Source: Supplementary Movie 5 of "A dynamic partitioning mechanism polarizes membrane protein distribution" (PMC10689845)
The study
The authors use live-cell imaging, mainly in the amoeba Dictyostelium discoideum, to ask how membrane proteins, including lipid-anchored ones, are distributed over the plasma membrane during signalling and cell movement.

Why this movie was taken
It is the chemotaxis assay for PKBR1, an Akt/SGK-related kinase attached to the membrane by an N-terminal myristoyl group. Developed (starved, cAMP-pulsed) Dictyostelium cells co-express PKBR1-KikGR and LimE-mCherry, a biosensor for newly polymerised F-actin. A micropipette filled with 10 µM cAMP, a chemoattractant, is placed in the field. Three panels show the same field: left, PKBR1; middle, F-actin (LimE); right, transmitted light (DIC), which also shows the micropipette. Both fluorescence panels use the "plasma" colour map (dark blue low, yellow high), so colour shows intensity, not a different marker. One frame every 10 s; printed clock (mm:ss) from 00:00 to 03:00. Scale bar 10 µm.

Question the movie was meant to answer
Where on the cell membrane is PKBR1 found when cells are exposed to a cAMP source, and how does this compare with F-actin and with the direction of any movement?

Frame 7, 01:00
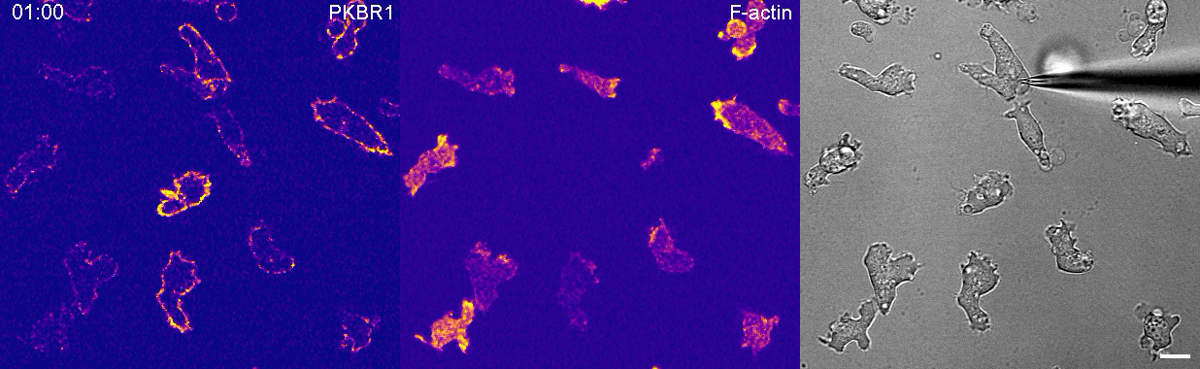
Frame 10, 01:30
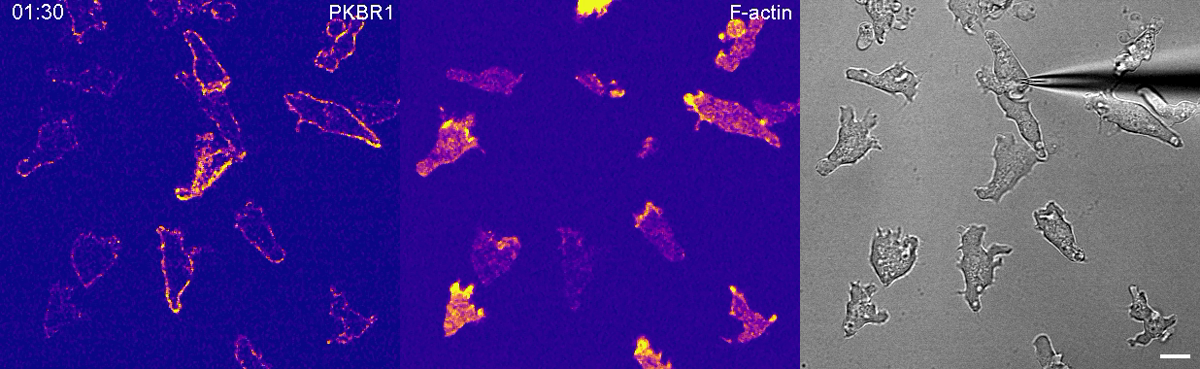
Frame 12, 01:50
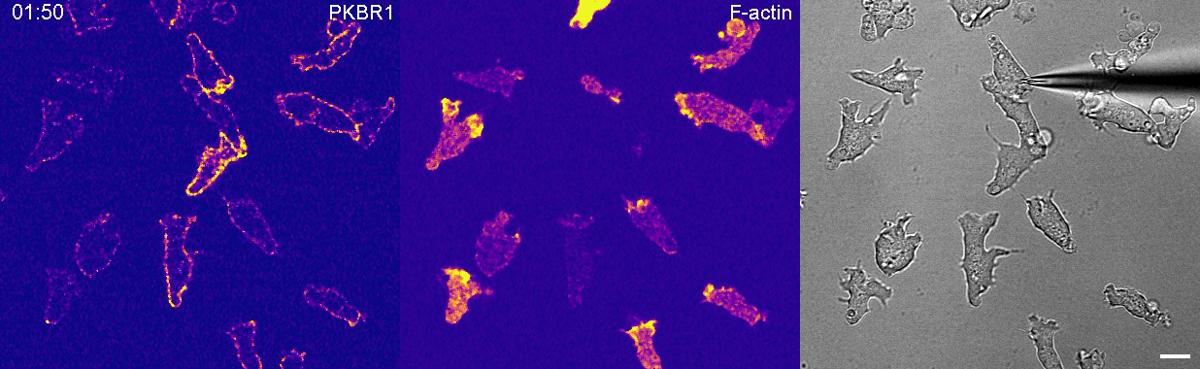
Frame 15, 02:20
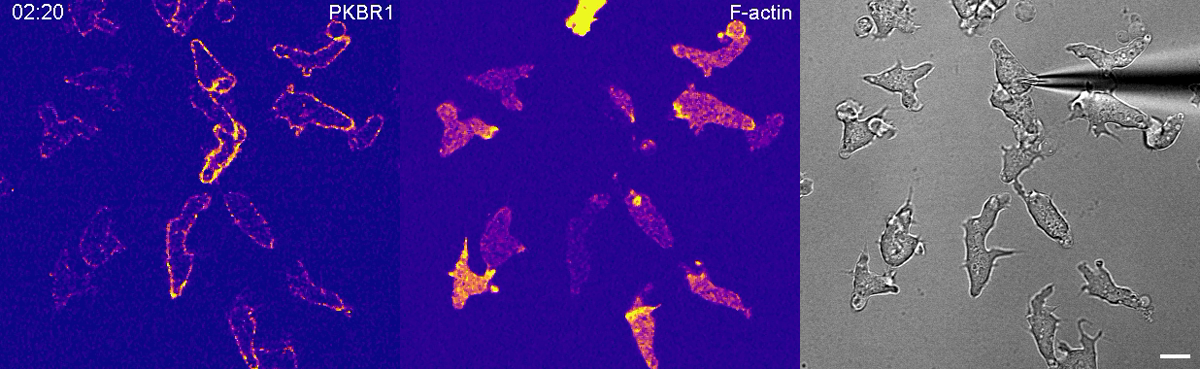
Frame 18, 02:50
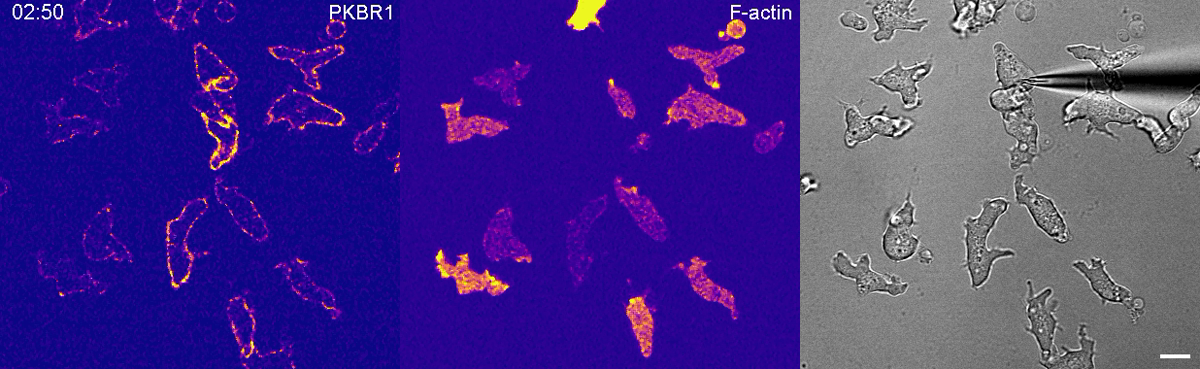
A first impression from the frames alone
A front-promoting kinase sits mainly on flanks and tail while the LimE front advances. The star-shaped cell stands free and carries more PKBR1 on its tail than on its LimE-bearing front for about two minutes. PKBR1 is known to be TORC2-phosphorylated at fronts, so one would expect it there. Probably front signalling shortens its membrane residence, or it prefers back-state lipids. Most PKBR1 may then be held away from its activators, with only a small active fraction at the front. Smooth flanks are also PKBR1-rich, which argues against folding alone.

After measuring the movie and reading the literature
PKBR1 kinase is sparse at crawling cell fronts
In five measured amoebae crawling toward a chemical signal, a membrane-anchored kinase that is switched on at the front was sparser at the front than behind it, as the source paper itself reports from this same movie.

What cannot be settled from this movie comes first: it has no uniform membrane marker and no readout of active PKBR1, so neither cause nor active fraction is tested here, and the cell beneath the shaft could not be separated after frame 7.

PKBR1 is an Akt-like kinase anchored to the membrane and activated at the front of chemotaxing Dictyostelium. I converted the colour panels to intensity, outlined cells and defined front by direction to the pipette. In the star-shaped cell the front third carried 0.46-0.67 of the back third's PKBR1 in 10 of 10 usable frames from 7 to 17, while LimE was about twofold higher in front. The lower-right, mid-right and bottom cells have medians of 0.66, 0.81 and 0.30, making 35 of 35 late cell-frames at or below 1 in four cells. The shaft cell was below 1 in 6 of 6 frames from 2 to 7. With the tail tip left out, flanks exceed the front in 36 of 42 cell-frames.

Some measurements narrow the claim. Outside the star cell only the foremost sixth is clearly low, and the extreme tail is not the brightest part of any cell. In the bottom cell that front tip is low in LimE too, so thin or defocused membrane may exaggerate it. PKBR1 and LimE along the rim correlate weakly positively. What is seen is a cell-scale front deficit, not a local mirror image nor a tail-tip cap.

On mechanism, the reader's shorter-residence idea is disfavoured: global cAMP causes no acute loss of PKBR1 in one cell, though its rim ratio drifts down slightly, and photoconverted PKBR1 spreads without loss in 2 of 2 examples. Back-state preference fits better. In waves, the high-to-low-PIP3 ratio is 0.58 for PKBR1 and 0.68 for its N-terminal fragment, against 0.93 for cAR1, although by correlation cAR1 overlaps them. Lateral partitioning, supported by the paper's photoconversion and diffusion data, is my choice at about 75%, inferred for these cells.

Nothing here is new. The paper states the front depletion and back enrichment citing this movie, Supplementary Fig. 4a shows its frames with arrows on the same tails, and the Discussion states the same paradox. A later review repeats the mechanism. I add only numbers for five cells, so interest as a lead is low.

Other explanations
1. Membrane folding, uropod overlap, or thin/out-of-focus front tips. For: no membrane marker; tail bin narrow (about 12-19 px); in the bottom cell the front tip is low in LimE as well; lower right is flat in LimE. Against: flanks exceed the front in 36 of 42 cell-frames with the tail tip dropped; in the star cell LimE is highest (1.83) exactly where PKBR1 is lowest (0.61); cAR1 ratio 0.93 on ventral membrane. About 14% as main cause; probably contributes in some cells.

2. Front signalling shortens PKBR1 membrane residence (reader's first option). For: same picture; PTEN and CynA do this; small slow decline in a check and in Fig. 4e. Against: no acute loss on global cAMP in 1 cell, no loss of converted signal in 2 of 2 examples. About 4%.

3. Rearward membrane flow. For: a reviewer raised it for HL60 cells. Against: the paper reports redistribution without cell movement or cytoskeletal activity. About 4%. Not tested by me.

4. Display, bleed-through or focus of the whole field. Against: little saturation, opposite gradients between channels in the star and mid-right cells. About 2%.

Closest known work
PMC10689845 (source, opened): the nearest; same movie, same observation, same paradox and a mechanism. Left over here: only front/back numbers for five cells.
PMC12380181 (opened): 2025 review restating that lipid-anchored back proteins polarise by differential diffusion while staying on the membrane.
PMC8855053 (opened passages): Teep1 at the trailing edge opposite LimE, and imaged in cAMP chemotaxis; differs because Teep1 leaves the membrane on stimulation.
PMC4865869 (opened passages): TORC2 phosphorylates PKBR1 and acts at the front; activity, not PKBR1 location.
PMC4018231 (tried, not in the open collection): known here only by its title, on PIP3-independent TorC2 and PKB activation at the leading edge.

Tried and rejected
Rim rank correlation of PKBR1 with LimE came out weakly positive in all five cells: counts against a local mirror image and is reported as such; a cell-shape cause is my inference, not tested. Star frame 16 (merged mask) excluded; shaft frame 8 unreliable and later frames unscored. Crude wave correlation gave cAR1 a negative value (-0.21, ranges overlapping PKBR1), unlike the paper's near zero, so the method has a bias toward negative r; the intensity ratio separates better. Movie 17 total magenta rises slightly, probably as signal spreads out of saturation, so it argues only against loss. Searches found nothing closer than the source.

